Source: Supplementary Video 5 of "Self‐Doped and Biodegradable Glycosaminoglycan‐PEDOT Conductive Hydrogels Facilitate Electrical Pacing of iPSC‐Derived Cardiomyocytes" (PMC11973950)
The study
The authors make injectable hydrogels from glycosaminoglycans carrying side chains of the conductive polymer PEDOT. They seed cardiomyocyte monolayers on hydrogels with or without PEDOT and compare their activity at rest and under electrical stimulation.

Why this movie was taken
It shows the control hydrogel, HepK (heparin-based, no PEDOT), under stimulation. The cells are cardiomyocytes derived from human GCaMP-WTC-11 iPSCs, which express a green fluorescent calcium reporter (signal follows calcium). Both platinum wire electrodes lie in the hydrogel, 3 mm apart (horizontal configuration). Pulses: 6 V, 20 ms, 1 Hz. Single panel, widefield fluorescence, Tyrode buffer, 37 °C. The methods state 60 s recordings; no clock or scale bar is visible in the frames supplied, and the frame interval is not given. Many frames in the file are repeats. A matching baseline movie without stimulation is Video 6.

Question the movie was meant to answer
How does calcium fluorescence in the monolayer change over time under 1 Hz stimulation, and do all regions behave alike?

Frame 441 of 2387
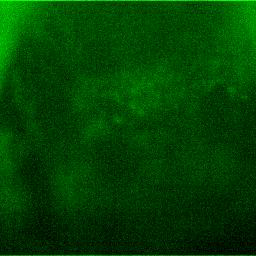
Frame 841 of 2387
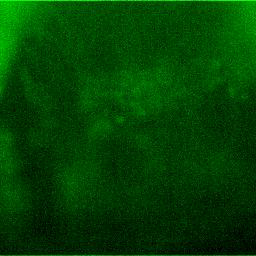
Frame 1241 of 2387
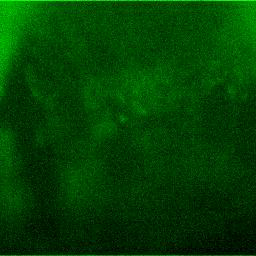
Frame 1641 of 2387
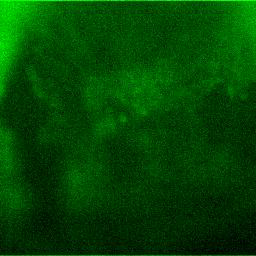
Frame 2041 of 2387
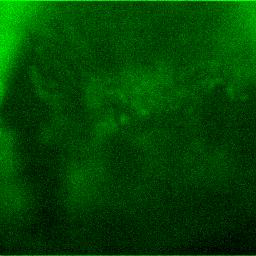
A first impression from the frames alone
The sheet's edge withdraws during pacing, fast at first and then nearly stopping. Seen: the strand is barely distinct from the corner glow in the first frames. It starts to separate around frames 273-478, moves inward by about 8% of the field width, and slows strongly after about frame 1200. Nearby patches follow less and far-side cells hardly move, so this is not stage drift. In the notes, the same field in Video 6 moved by about 0.5% or less without pulses. Inference: a slowing approach to a new position looks like viscoelastic relaxation after a change in load. The load could be active compaction by cardiomyocytes beating more often, or release of a weak adhesion to a soft heparin gel. It would mean that pacing reshapes the tissue while its calcium rhythm is being tested. The background does not mention this.

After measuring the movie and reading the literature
Heart-cell sheet edge comes loose and recoils
In one of six recordings of human heart cells on soft gels, the edge of the cell sheet leaves its neighbours, pulls in by 10-14% of the picture and then slows, as a stretched sheet that has come loose might; whether the electrical pulses set it off cannot be told.

First, what could not be tested: no gel marker, drug or force measurement exists here, and only one paired unpaced control. The cause is therefore inferred, from one event.

Heart cells pull on what they sit on. If the edge of a sheet under tension loses its hold, a gap should open and the sheet should shrink towards the part still held. This is what Video 5 most resembles. At a fixed calcium phase in every beat, a strand leaves border cells that hardly move. It travels 25-37 pixels, 10-14% of the field rather than 8%. Patches further in move 11-13 pixels, the centre 2.6, and the right side about one the other way. A known warp was recovered within about 2 pixels.

The reader's time course needs correcting. The strand holds for 3-5 s, runs at up to about 1.7 pixels per second, reaches half-way at 17 s and is still creeping at the end. The interior starts at 7-11 s, and one feature holds until about beat 12. Onset at the edge, inward spread and slowing suit release and damped recoil.

Six movies were compared. The steep jump between moving and still tissue is 11.7 pixels over 8 in Video 5, against 3.7 in its unpaced match, Video 6. Video 7, paced, also has a jump (9.3), but everything there moves and focus is lost, so I do not count it. The clear event is thus 1 of 4 paced and 0 of 2 unpaced movies.

Does pacing cause it? Video 6 favours this, as strand and patches there stay within 0.6 pixel in x. Against it, paced Video 9 stays put, and one blob was already creeping in Video 6 and between the movies. Unpaced Video 8 moves up to 20 pixels, but mainly as a whole and without a jump, so it shows that HepK preparations can shift unpaced, not that they tear. The trigger is open.

Weak hold on the gel is plausible but mixed: the text reports poor adhesion without double fibronectin, yet Figure S5 shows good coverage of HepK at 48 h with coating. Gel cracking or field-driven gel movement is not excluded. Sharpness rises by 28% across Video 5, so some focus change may accompany the movement.

The paper neither plots nor mentions this. Edge peeling with pinning is published for fibroblast sheets (PMC13274700), and contractile hole opening for smooth muscle (PMC10008632). This is one more case of a known kind, useful mainly as a warning that fixed measurement regions do not stay on the same cells.

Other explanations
1. Pacing triggers the release (about 25%, may coexist with the best explanation). For: same field still in V6 unpaced, moves in V5; no edge jump in 2 unpaced movies. Against: only 1 clear event in 4 paced movies; V9 paced does not move; onset comes 3-5 s into a recording already captured at beat 1; the blob crept 2.2 px in V6 and about 7 px more between movies. V8 moves unpaced, but mostly as translation without a tear, so it is a weaker counterexample than it first looked. 2. Pure pacing compaction without detachment (about 10%): does not explain the jump. 3. Gel deformation, electro-osmosis or gas at the wires at 6 V (about 15%): not excluded, no gel marker; a smooth gel movement does not easily give an 11.7 px jump over 8 px, but a crack in the gel could. 4. Stage drift (<2%): field is graded, right side and corner nearly still. 5. Refocus contributing (about 5%): relative sharpness rises 28% over V5, but defocus does not carry a strand 30 px past static cells. 6. Tracking artefact: rejected by kymographs and warp control.

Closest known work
Nearest: PMC13274700 (opened at passages): fibroblast sheets on PDMS peel spontaneously from edges, contract, and stall at pinned points over 5-25 min. Same: edge-first release, contraction, pinning. Differs: fibroblasts, unpaced, slower, stiff substrate. PMC10008632 (opened at passages): smooth muscle sheets open holes like brittle viscoelastic fracture, over hours, reduced by blebbistatin. PMC9299844 (opened at passages): hiPSC cardiomyocyte sheets detached on purpose by cooling; twitch shape, not recoil. PMC7511828 (abstract only): per-beat motion of paced hiPSC-CM sheets. Left as new: one instance in a beating, paced hiPSC cardiomyocyte sheet on a heparin gel, within a minute.

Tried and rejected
Single-row edge tracking locked to the corner for one strand row and jumped in others; replaced by chained flow and kymographs. Beat-by-beat ratcheting: offsets of about 1 px with large bootstrap error as the signal dims, so unresolved (an earlier attempt crashed). My first reading that V8 repeats the finding unpaced was narrowed: it is mostly translation, with no jump. No scale, so no micrometres. V2, V3, V4, V10, V11, V12 not opened (limit), so V1 has no unpaced match.

